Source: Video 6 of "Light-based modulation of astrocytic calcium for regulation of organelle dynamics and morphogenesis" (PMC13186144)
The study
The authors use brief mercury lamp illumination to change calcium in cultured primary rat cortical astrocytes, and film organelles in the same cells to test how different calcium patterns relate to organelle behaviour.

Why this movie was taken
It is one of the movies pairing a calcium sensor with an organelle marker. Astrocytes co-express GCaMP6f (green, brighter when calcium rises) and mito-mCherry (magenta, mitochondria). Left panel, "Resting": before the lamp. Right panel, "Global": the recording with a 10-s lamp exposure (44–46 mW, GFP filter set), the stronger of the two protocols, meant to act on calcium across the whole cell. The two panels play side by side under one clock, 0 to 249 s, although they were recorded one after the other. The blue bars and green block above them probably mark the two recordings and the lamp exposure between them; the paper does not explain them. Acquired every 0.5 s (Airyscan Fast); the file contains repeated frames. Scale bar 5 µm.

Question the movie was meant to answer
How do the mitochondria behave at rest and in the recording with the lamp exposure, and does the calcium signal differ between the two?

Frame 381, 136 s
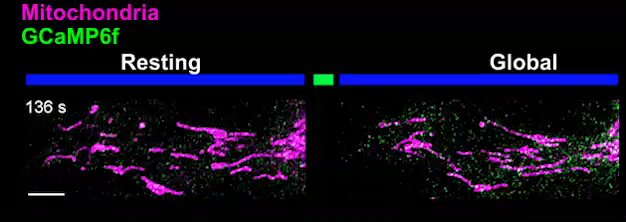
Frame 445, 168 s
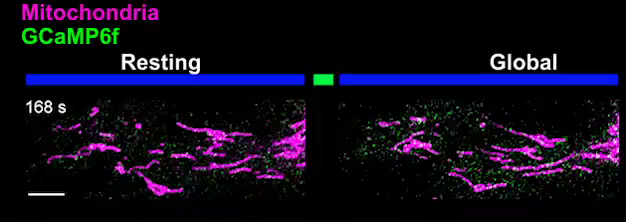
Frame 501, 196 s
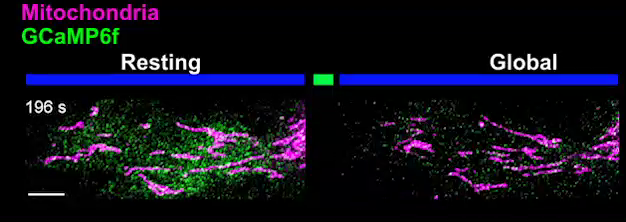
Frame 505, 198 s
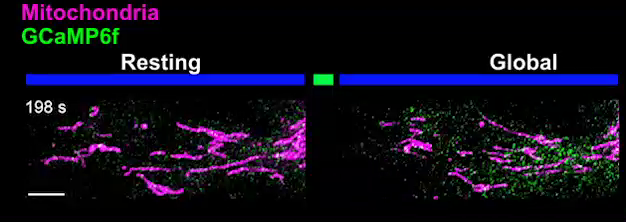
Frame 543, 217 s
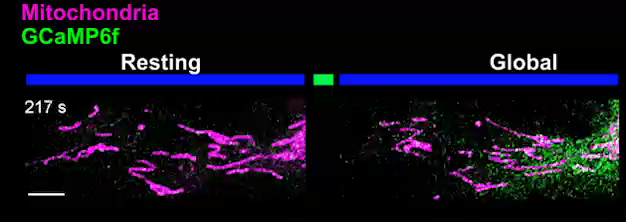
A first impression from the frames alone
An end segment appears to pass from one mitochondrion to another through a free intermediate. Seen: the end of the lower tubule is separate from about 114-120 s, remains a free piece for roughly 100 s, and is joined to or overlapping a branch of the crowded cluster at 234-249 s. It does not return to the tubule that lost it. The notes treated the division and the later joining as separate events; together they look like partner switching. Inference: fission followed by fusion with a new partner would move matrix and DNA locally without transporting a whole mitochondrion. Contact without fusion would look the same.

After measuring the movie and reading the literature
A mitochondrial end piece joins a new neighbour
In one astrocyte, the end of one mitochondrion breaks away, spends about 110 seconds as a small separate piece that briefly meets a rod beside a nearby mitochondrial cluster, and is then linked by a new thin branch to that cluster and not to its original tubule; whether the contents mix was not tested.

The test that would settle this finding, mixing of matrix contents, cannot be made here: both partners carry one label, the display is near saturation, and brightness equalising told me nothing. What follows is one event in one cell.

The right-hand end of the lower long tubule is at first joined by a dim link that flickers and opens briefly at 96-105 s. At 117-119 s it goes for good. Its weakest pixel falls from 100-125 to about 25 or less and never recovers, while the parent stays bright beside a gap that widens to about 1 µm. The earlier flicker warns that a dim link is not proof of continuity, nor a gap proof of division; 130 s at background is the stronger evidence.

The piece is free for about 110 s, but not undisturbed as the first reader wrote. At 175-176 s a rod lies between it and the cluster; by 177-179 s the rod is attached to the piece, which then becomes a small loop. Its label rises 25-34% while three reference mitochondria fall 6-8%. The nearby cluster strip falls only slightly more than these, so whether the rod came from the cluster is open.

The lasting join starts at 227-228 s, earlier than noted. A thin branch from the cluster's arm reaches the piece and brightens until the movie ends. Both ends of the piece then shift about 0.8 µm towards the cluster. The arm's faint link to the upper tubule disappears within 2-3 s of the new contact, a single coincidence.

Partner change is therefore seen as geometry (1 of 1). Membrane fission and fusion are inferred, at about 60%; docking or overlap is about 30%. The cause is untested. In the Resting half I followed one free looped piece joining a tubule without the lamp, so the light is not required for joining. It cannot be shown to be the same piece: the tubule moved and the positions disagree. Video 7 is not resolvable.

The paper reports motility arrest only. Figs 3, 4, 5 and S3, the review history and Table S1 show no such event. Fission followed by fusion is the commonest paired event in HeLa and MEF cells, detached fragments fusing elsewhere have been counted, and thin tubules that pass matrix GFP are known. This is an astrocyte example of known behaviour; its modest value is in showing that at least one shape change continued in a recording described as halted.

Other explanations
(a) Docking or overlap without fusion, including a mitochondrion sliding over or under the piece, about 30%. For: one colour, projection, crowded cluster, short record. Against: a branch forms, persists and brightens, and the piece moves with it.
(b) The piece never left its parent (very thin or out-of-plane bridge), about 8%. For: flicker and closed gaps before 117 s. Against: 130 s at background, gap widening to about 1 µm, parent bright, later movement away.
(c) Compression, focus or repeated-frame artefact, about 2%. Against: visible in single frames, reference mitochondria steady.
Separate question, cause: a lamp or calcium trigger is untested; joining occurs without the lamp in 1 Resting case.

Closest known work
Nearest: PMC3359327 (opened), HeLa and MEF time-lapse of paired events, including fission followed by fusion (Fi-Fu, 'run and kiss', the most frequent at 0.41 in HeLa), with an example that re-fuses together with another mitochondrion. Same: split, then join involving another mitochondrion. Differs: cell type, 15-60 s timing, no thin branch described in the passages read. What is left as new: one astrocyte example with a 110-s free interval, an intermediate rod contact and a branch sent from the new partner.
PMC10998583 (opened): tail-autotomy fission in COS-7; of detached fragments with mtDNA 39.4% later fused with another mtDNA-containing mitochondrion, of those without 58.6% fused. Same: detached piece joins another mitochondrion. Differs: thin-tail fission, mtDNA markers.
PMC10215794 (opened): review; matrix GFP passes through a transient dynamic tubule within seconds. Same: thin branch to a neighbour. Its primary source PMC4650629 could not be opened.
PMC4705540 (opened): regular fusion and fission of axonal mitochondria.
PMC5056443 (opened): fragments re-fuse after actin-driven fission.
PMC10184899 (opened): network tracking of fission and fusion.
PMC12406776 (opened): Drp1 and Mfn1 knockdown in astrocytes; no partner tracking in the passages read.

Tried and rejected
Same piece in both recordings: the break lies at nearly the same registered x as the junction formed at rest (250-251), suggesting re-splitting at the seam. Rejected: registration correlation is only 0.42, the tubule ends moved about 15-20 px, and the position along the tubule differs (42% versus 67%).
Brightness equalising as a mixing test: uninformative (near saturation, width confounded).
Centroid shift: replaced by tip positions because the branch could enter the box.
First parent-piece bottleneck: repeated with corrected seeds; same break, higher early values.
First Resting kymograph: fixed band missed the arched tubule; redone, early columns still catch neighbours.
Donor loss in the cluster: 0.86 against 0.92-0.94, too small to count.
Calcium trigger: no consistent timing.

